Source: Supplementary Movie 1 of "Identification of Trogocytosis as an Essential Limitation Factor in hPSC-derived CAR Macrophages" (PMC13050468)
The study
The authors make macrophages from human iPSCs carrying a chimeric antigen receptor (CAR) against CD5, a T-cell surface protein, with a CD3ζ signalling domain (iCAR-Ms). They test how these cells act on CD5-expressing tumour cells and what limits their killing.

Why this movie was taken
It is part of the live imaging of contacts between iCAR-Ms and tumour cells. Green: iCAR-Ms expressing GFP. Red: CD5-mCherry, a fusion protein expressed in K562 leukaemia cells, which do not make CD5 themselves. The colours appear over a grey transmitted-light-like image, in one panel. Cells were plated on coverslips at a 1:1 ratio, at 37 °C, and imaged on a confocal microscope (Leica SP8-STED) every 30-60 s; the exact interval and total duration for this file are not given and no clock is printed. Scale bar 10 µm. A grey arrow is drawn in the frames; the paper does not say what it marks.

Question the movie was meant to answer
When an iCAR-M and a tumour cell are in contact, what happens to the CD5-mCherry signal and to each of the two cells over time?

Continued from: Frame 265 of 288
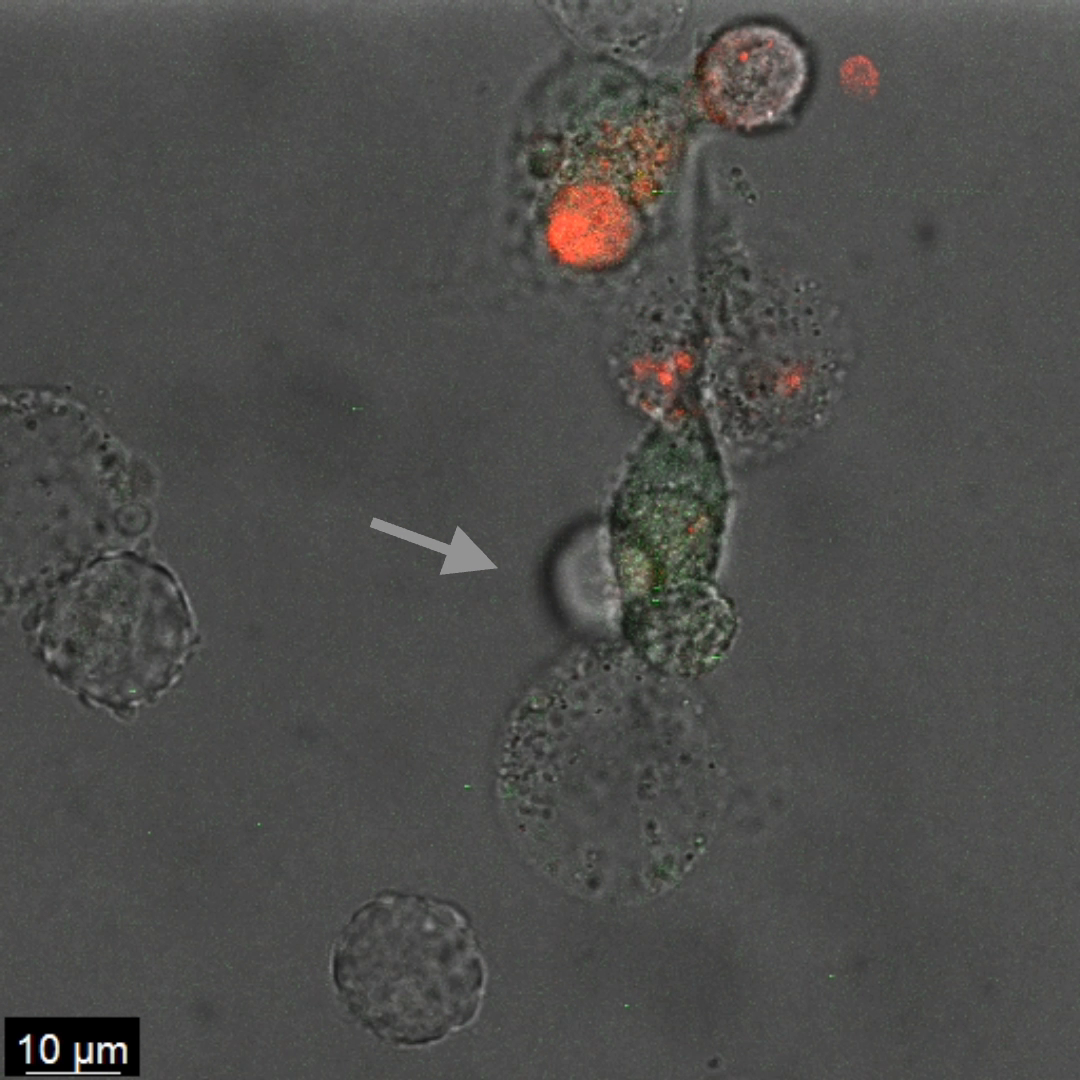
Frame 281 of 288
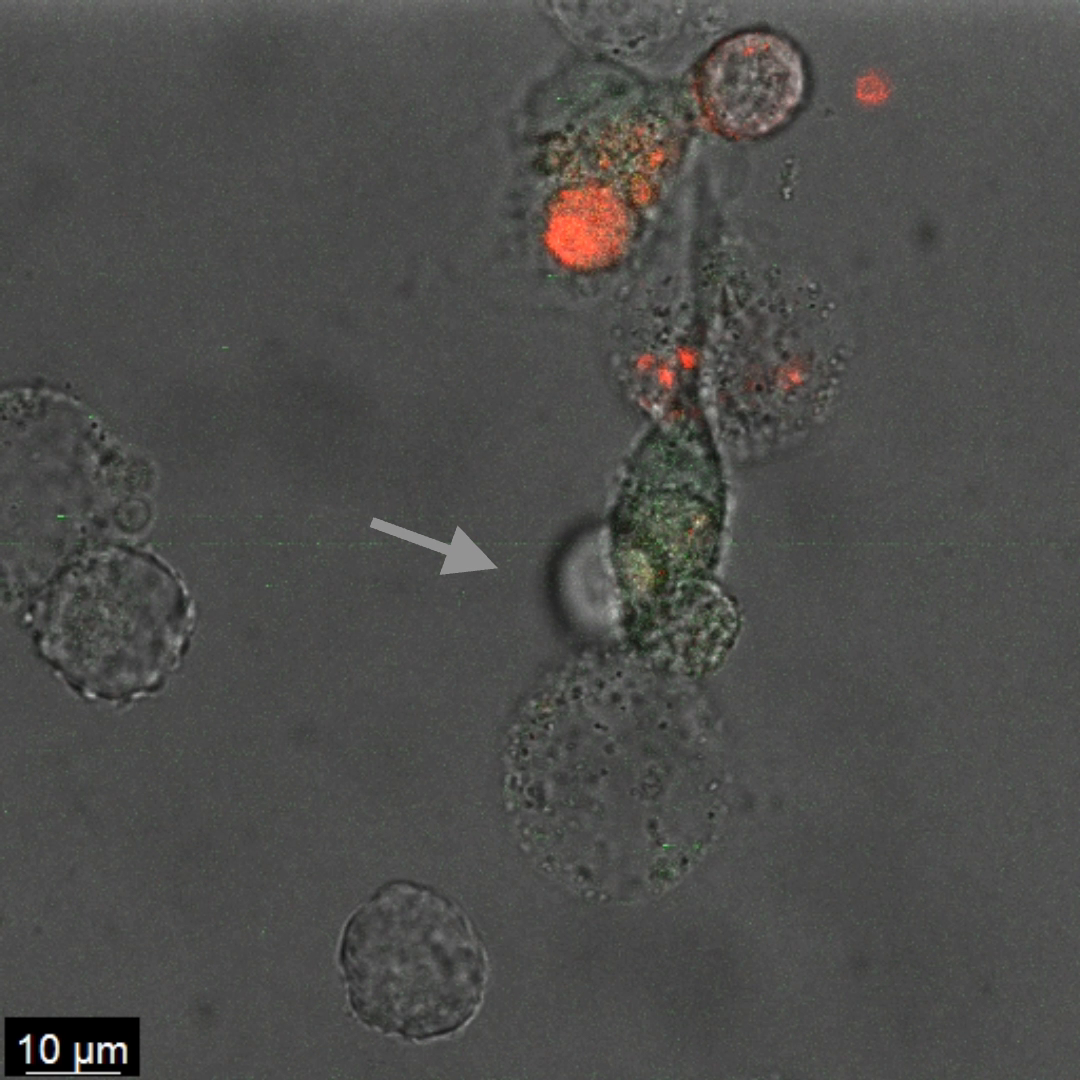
The iCAR-M keeps its K562 target attached but unswallowed in one further independent view. The exposed cap narrows by at most about 1 µm against a nearly stationary macrophage, a change within the range of earlier reversals. It stays smooth and uncupped, without visible rupture or blebbing. The pale, yellowish area inside the contact recurs as a rounder patch, so it is a lasting feature, but could still be either overlying cytoplasm or a compartment with transferred CD5-mCherry. The other specks rearrange without a clear gain. The evidence so far supports prolonged adhesion, while trogocytosis and killing remain unproven.

The prey-laden macrophage retains its large mCherry body, with a smaller mCherry-positive compartment now more distinct beside it, probably through phagosome movement or sorting. In the flat neighbour, mCherry patches become more compact, consistent with continued endosome traffic.

The neighbouring CD5-mCherry cell stays attached by its mCherry-rich side. The separate mCherry body moves about 2 µm, somewhat independently of that cell, favouring a separate fragment, vesicle or out-of-focus cell over a fixed extension.

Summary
CAR on the iCAR-Ms binds CD5 on the K562 cell; in other macrophages a CD3ζ CAR triggers uptake, probably through Syk (PMC6008046). The film holds 24 real images, perhaps 12-24 minutes. At frame 1 the arrowed pair already touches, the target shows a CD5-mCherry rim and internal cluster, and small mCherry puncta line the contact. From frame 13 these form one focus. The target then moves up and against the macrophage, and the smaller GFP-positive lobe travels with it, about 3 µm by frame 73 and 7 µm by frame 205. The flat cell below follows by about 3 µm while distant cells stay within about 1 µm, so this is pulling or crawling within the chain, not stage drift. Overlap pauses (frame 100), reverses (frames 109-181) and grows again (frames 193-241). By frame 281 the target has travelled roughly 8 µm relative to the macrophage and only about half remains exposed, smooth and without an enclosing cup. The prey-laden macrophage keeps its mCherry body throughout, while lamellae come and go beside it.

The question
The movie answers this partly. Adhesion is clear: the pair stays together in every real image, with CD5-mCherry at the junction in frames 1-61 and 109-181. The exposed target loses nearly all its mCherry: about half by frame 49, nearly 90% by frame 73 and almost everything by frame 277. Bleaching does not explain this, because a second CD5-mCherry cell and the flat neighbour stay nearly constant. In the control film, a target touching a macrophage without the CAR keeps about 80%. The authors' legend calls this film trogocytosis, and in other CAR macrophages nibbling is common and whole-cell eating rare (PMC6008046). Stripping cannot be the whole cause, however: the internal cluster fades with the rim as the target's edge defocuses, and signal rebounds to about 40% at frame 181 when the target backs out. Outside the overlap the macrophage gains no mCherry. The best sign of transfer is the pale patch inside the contact (frames 229-281), with about twice the mCherry of nearby cytoplasm, but it could be the target's hidden face. No detachment, complete swallowing or killing is shown; the target remains unruptured and the macrophage GFP-positive.

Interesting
1. The mCherry body in the prey-laden macrophage shrinks from 9.9 to about 9.1 µm and looks more uniform (frames 1, 133, 277), a smaller body beside it dims by about 30%, and nearby patches become smaller granules. Prey may be digested and phagosomes fragmented; mCherry is known to keep fluorescing in lysosomes (PMC3931630). Moderate confidence, because focus could contribute. Test with LAMP1 and pH reporters, z-stacks and bafilomycin.

2. The second CD5-mCherry cell's rim is roughly even in frames 61-97, mostly 1.5-2 times brighter toward the prey-laden macrophage in frames 109-205, and about 3 times in frames 217-241, while its whole-cell signal barely changes. It remains enriched, more variably, to the end. CAR binding may cluster CD5 there. Moderate confidence, because tilt matters. Antibody-coated B cells likewise concentrate bound antibody at macrophage contacts (PMC3022012). Test with a signalling-dead CAR, a binding-dead CAR and a CD5-independent membrane dye.

3. A thin process begins to show from about frame 61 and by frames 217-281 runs, perhaps 20-25 µm, between the arrowed iCAR-M's far end and the upper cells, across the flat neighbour. It could be a probing or retraction fibre, and could link macrophages. Low confidence; its parent cell is uncertain. Test with membrane-targeted GFP, LifeAct and volumetric imaging.

